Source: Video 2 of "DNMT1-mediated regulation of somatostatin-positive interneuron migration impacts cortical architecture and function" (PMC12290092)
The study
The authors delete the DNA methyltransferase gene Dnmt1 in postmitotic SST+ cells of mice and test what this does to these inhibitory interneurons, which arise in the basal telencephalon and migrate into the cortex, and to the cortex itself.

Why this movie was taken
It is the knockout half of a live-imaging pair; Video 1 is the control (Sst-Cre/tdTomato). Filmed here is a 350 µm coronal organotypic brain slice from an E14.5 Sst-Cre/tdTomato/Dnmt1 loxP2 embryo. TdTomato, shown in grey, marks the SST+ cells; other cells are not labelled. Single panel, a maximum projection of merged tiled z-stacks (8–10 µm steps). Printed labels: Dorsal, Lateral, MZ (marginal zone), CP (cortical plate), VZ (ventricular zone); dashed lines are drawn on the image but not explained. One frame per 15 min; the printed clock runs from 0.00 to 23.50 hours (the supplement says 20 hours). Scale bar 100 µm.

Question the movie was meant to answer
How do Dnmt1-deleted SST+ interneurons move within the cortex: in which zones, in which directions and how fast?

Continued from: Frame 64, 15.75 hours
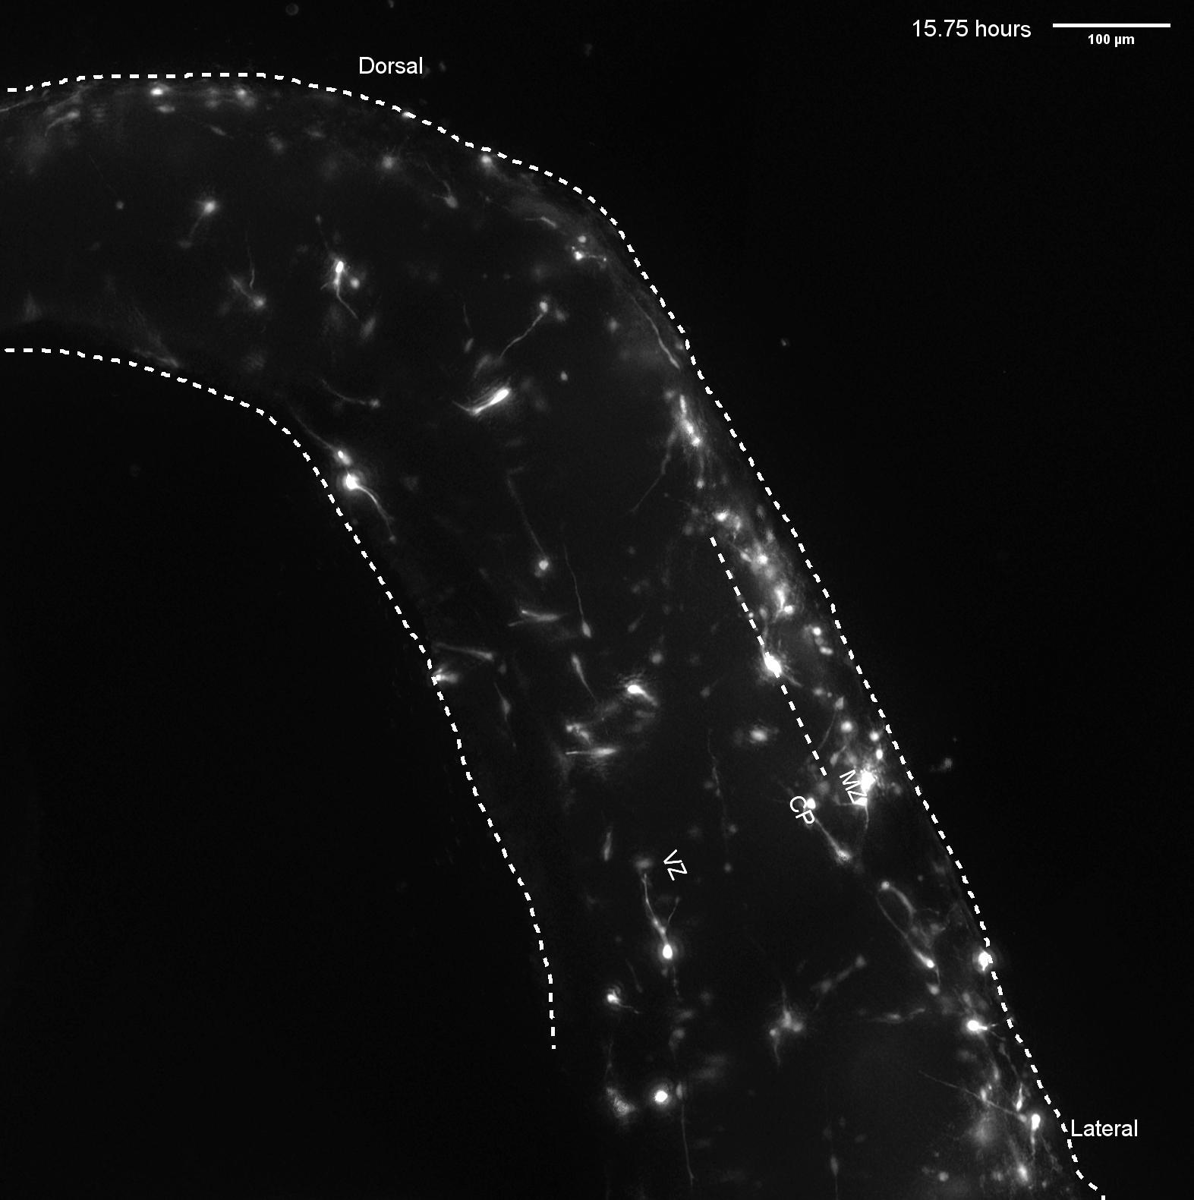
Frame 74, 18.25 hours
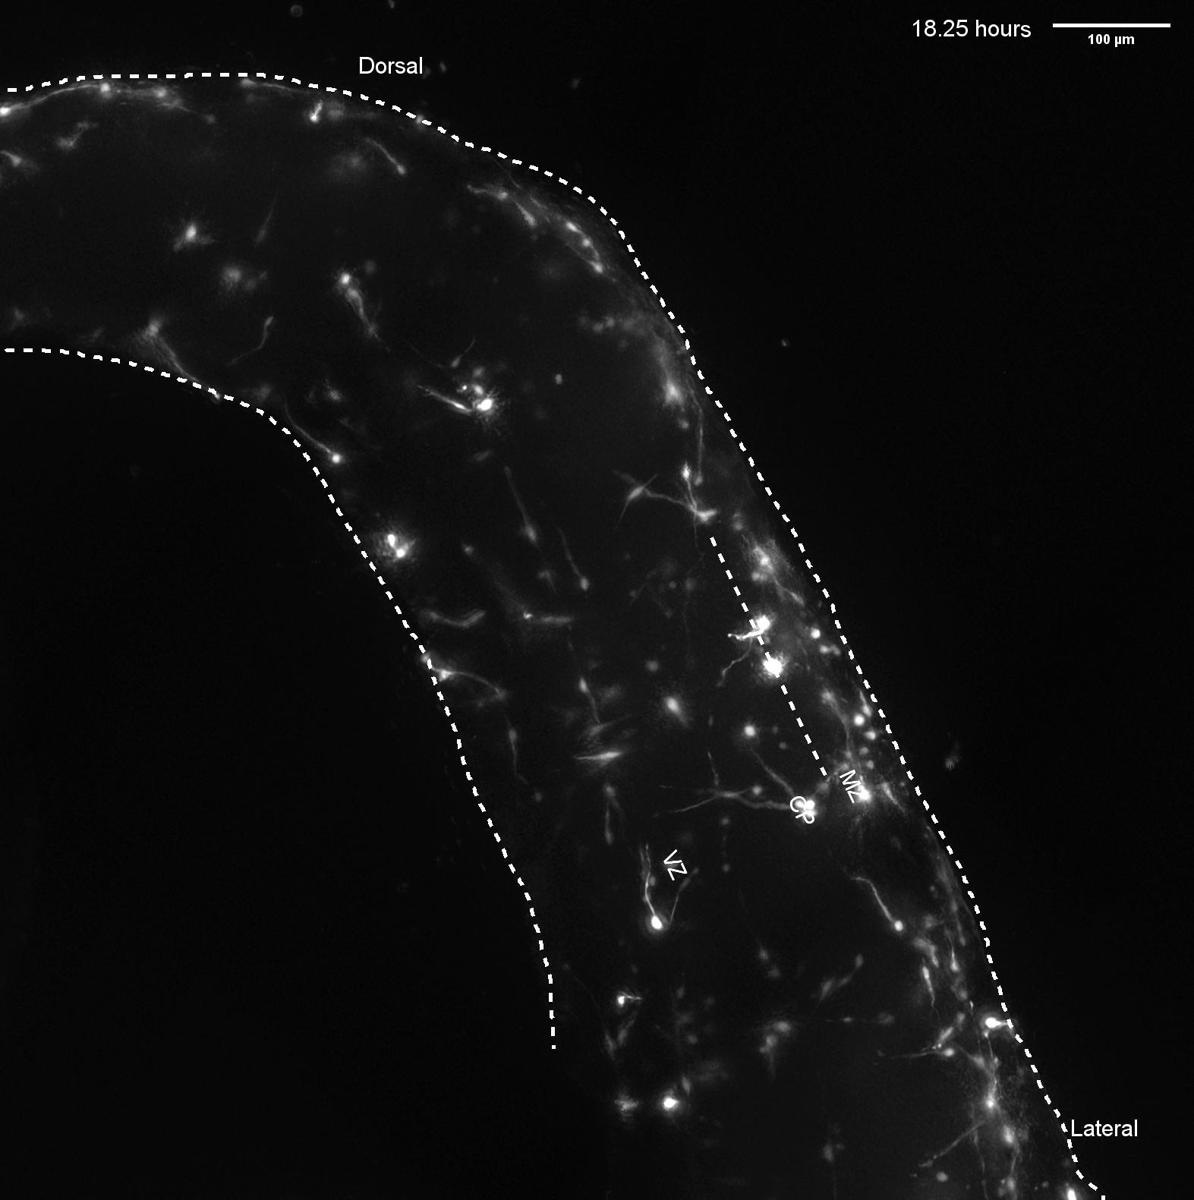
Several knockout SST+ interneurons now act on headings they had prepared. The deep-wall soma with the long dorsal process finally follows it, moving about 25 µm, mostly between 17 and 17.5 hours, while its neighbour advances about 40 µm the same way. Farther dorsally, a soma probably runs some 80 µm down its ventricle-directed process, nearly half of it in one quarter-hour. The bright cell it approaches stalls and grows a dorsomedial process, reversing its ventricular course.

Near the lateral MZ, bright somata in the CP lose their lateral process, and a branched, ventricle-directed one about 115 µm long grows from them, mainly after 16.5 hours; no soma has followed yet. Another cell leaves the MZ, moves about 25–30 µm inward by 17 hours, then stalls and becomes multipolar.

The ventricular-edge soma follows its lateral process about 65 µm, then rounds up and loses it. This may be a pause, but its fate is open. In the deep lateral wall, the slow cell reaches its fork with both branches retained, so its direction remains unsettled.

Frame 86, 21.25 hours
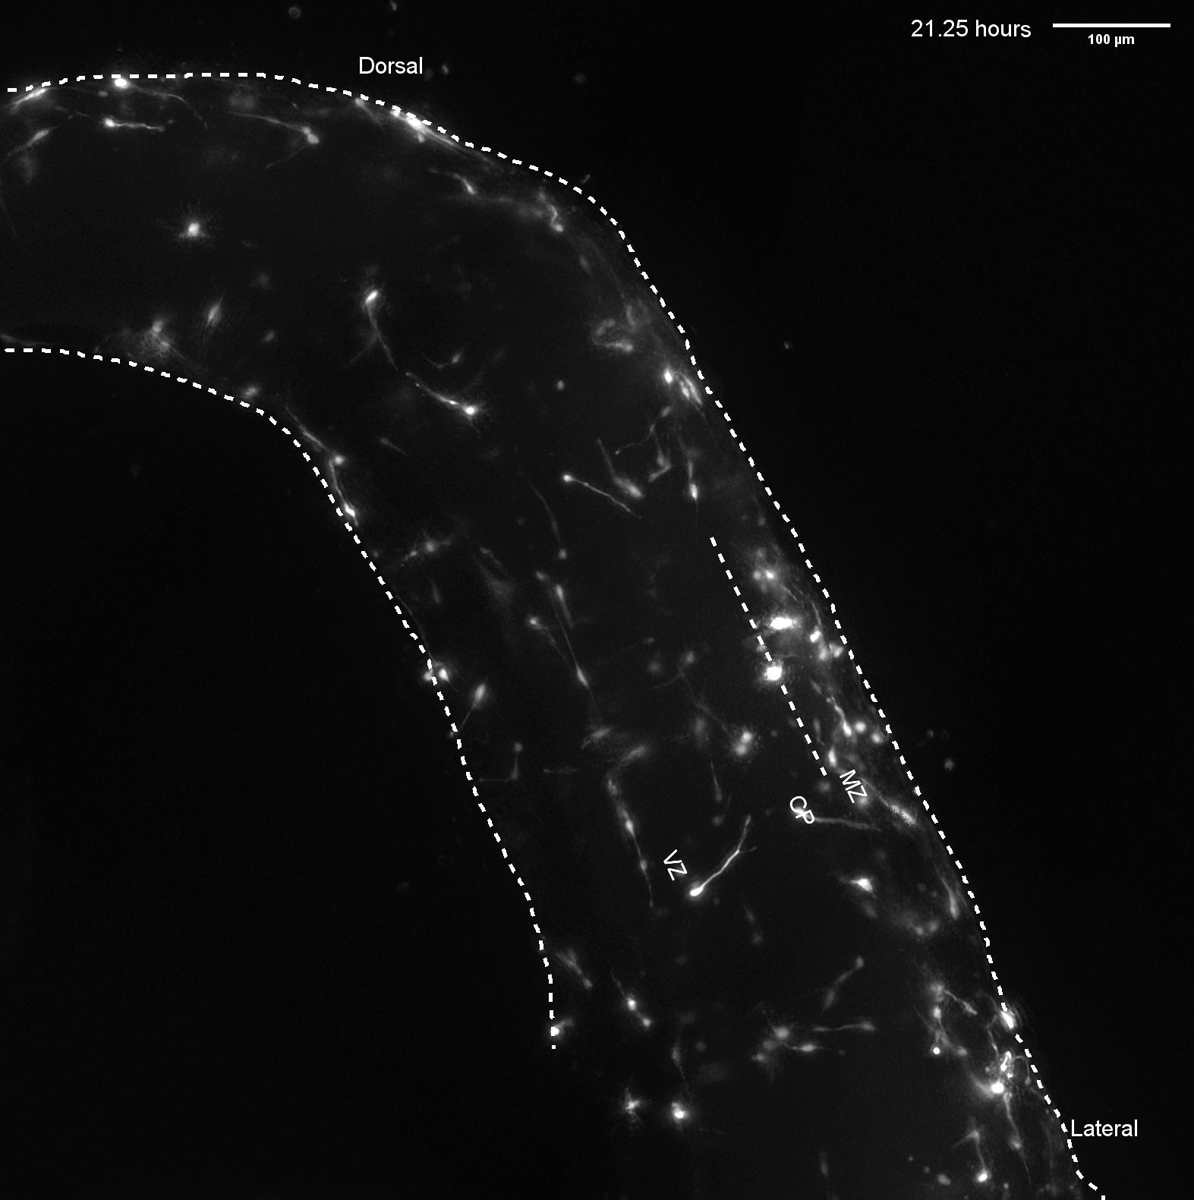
The knockout SST+ interneurons are still choosing between branches and then moving their somata. In the deep lateral wall, the forked cell withdraws its more ventricular branch by about 19.25 hours and thickens the pia-directed one. Only after 19.75 hours does the soma follow, by roughly 45 µm at about 30 µm/h, so the earlier stall ended in a choice.

At the CP somata, a cell probably travels down the ventricle-directed process. An elongated body lies along it by 19.25 hours, then turns to run parallel to the ventricle, switching from radial to tangential orientation. A soma left in the CP withdraws its ventricle-directed process after 20.25 hours and grows one of about 60 µm toward the pia, reversing its polarity without moving.

Farther dorsally, the bright stalled "cell" was probably at least two: one leaves laterally, drifting pialward, and covers about 70 µm behind a long process, while the other keeps its dorsomedial process but barely moves. The rounded ventricular-edge soma regrows a process by 20.25 hours, favouring a pause over death, though its later loss from view leaves its fate open. Dnmt1-deleted cells can therefore still repolarise late in culture.

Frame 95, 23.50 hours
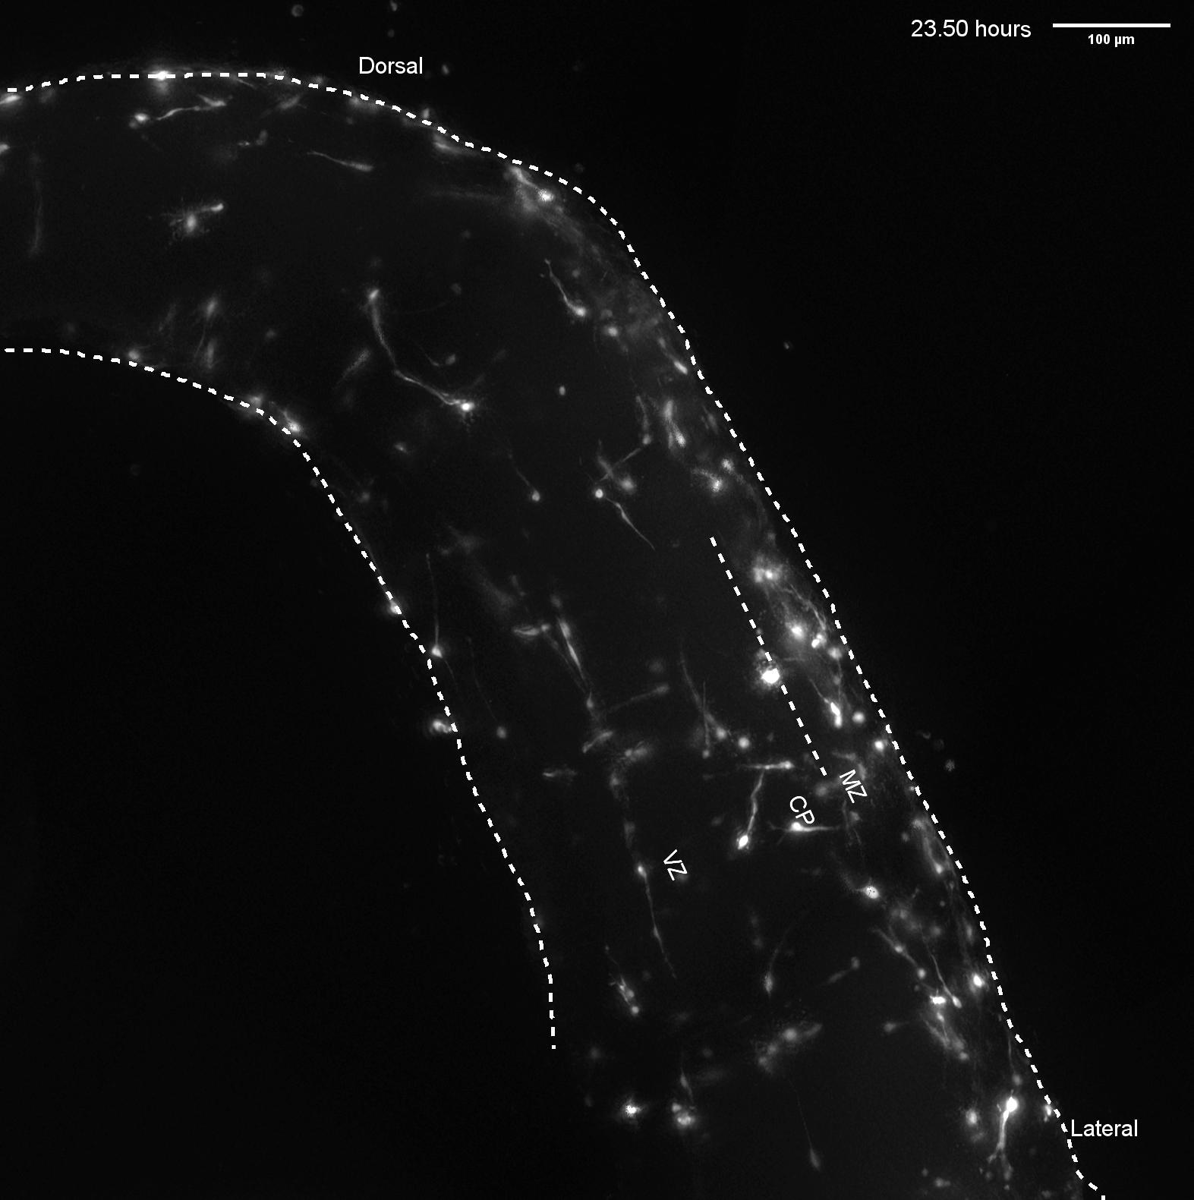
The knockout SST+ interneurons finish the movie still polarised and still crossing between zones both ways. In the deep lateral wall, the cell that chose its pia-directed branch keeps following it: the soma advances about 45–50 µm by 22.5 hours, then slows to roughly 10 µm/h as its process swings more dorsally, probably steering again. Near the MZ/CP border, a cell moves the opposite way: it extends a fine process toward the ventricle by 22.5 hours, and its soma follows about 30 µm later. The CP soma close by does not travel; its pia-directed process shortens from about 60 to 40 µm and short inward branches appear, so its new polarity was not acted on.

The tangential cell deeper in the wall lengthens its lateral process by roughly 60 µm, ahead of a smaller soma shift. A dorsal MZ cell probably travels about 95 µm inward and medially, while the bright dorsal-wall cell stays put, sprouting short processes.

Dnmt1 loss therefore leaves process-led migration intact; altered speed, pausing or MZ exit requires the control.

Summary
SST+ interneurons migrate by extending a leading process, selecting among its branches, then pulling the soma after it, probably by nucleokinesis. Dnmt1-deleted cells retained this cycle throughout. At 0 hours most labelled somata crowded the MZ, with scattered cells deep and few in the CP. Until about 2 hours tangential travel was most evident, in opposing directions in the MZ and along the ventricular surface. From 2.25–3.75 hours cells turned out of the MZ into the CP, but some withdrew probing processes or climbed back (4.75–6 hours). From 7–11.25 hours others moved deep into the wall in bursts; one left the MZ/CP border and approached the ventricle, then turned dorsally. The image stamped 9.75 hours is a misplaced copy of the 21.50-hour one, so a single sample is missing and tracks continue across it. Later cells still paused, branched, turned and resumed; one deep lateral cell withdrew a branch by 19.25 hours and followed the other pialward. Detectable MZ somata fell by about 40%, but they fell similarly in the control slice and the signal dims, so this is not evidence of redistribution caused by Dnmt1 loss.

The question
Knockout SST+ interneurons move in the MZ, at the MZ/CP border, in the CP, in the deep wall and along the ventricular surface. Headings are mixed: medial and lateral tangential (1.25–2.25 hours), inward from the MZ (3–4.75 and 7–8.25 hours), and back toward the pia (4.75–8.25 and 19.75–22.5 hours). Conspicuous moving somata cover about 25–100 µm/h, with pauses near zero and jumps approaching 50 µm in 15 minutes, which resembles normal MGE-derived interneurons in culture (mean about 55, maximum about 130 µm/h; PMC7642122). Tracking labelled spots the same way in the control movie gives a first comparison. In the MZ the two are alike: lateral and medial headings are roughly balanced, and 47% of one-hour steps exceed 15 µm against 39% in control. Deeper they differ: such steps make up 36% against 15% in the CP, and 33% against 7% in the deep wall. Knockout cells thus look more mobile outside the MZ. This is one slice per genotype, in projection, with automatic links that miss fast jumps, so slice quality or level could explain it.

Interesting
1. MZ exit looks provisional. Some cells probed inward and withdrew, or entered the wall and returned pialward (4.75–8.25 hours). Guidance may be re-evaluated after exit, or slice culture may weaken MZ cues. I am fairly confident of reversals, not of their cause. Test: track matched controls and score exits and returns, with CXCL12 signalling blocked or restored.

2. Long pauses often preceded a new heading. Somata stalled while processes bent, branched or withdrew (10.5–13.5 and 18.25–21.25 hours), so pausing may be a decision step. The clearest case hooked its process toward the ventricle before its soma rounded the bend at 13.25 hours. I am confident in a few cells. Test: label centrosome, nucleus and actin or microtubules, and ask whether centrosome entry into a branch predicts the choice; compare pause lengths with controls.

3. Cells repeatedly contacted or travelled along the ventricular surface, some rounding up there. They may sample cues or follow a scaffold, or be stressed. I am moderately sure of the location, unsure of the meaning; at least one rounded cell regrew a process. Test: co-label radial glia and a death reporter, and compare with fixed, uncultured brains.

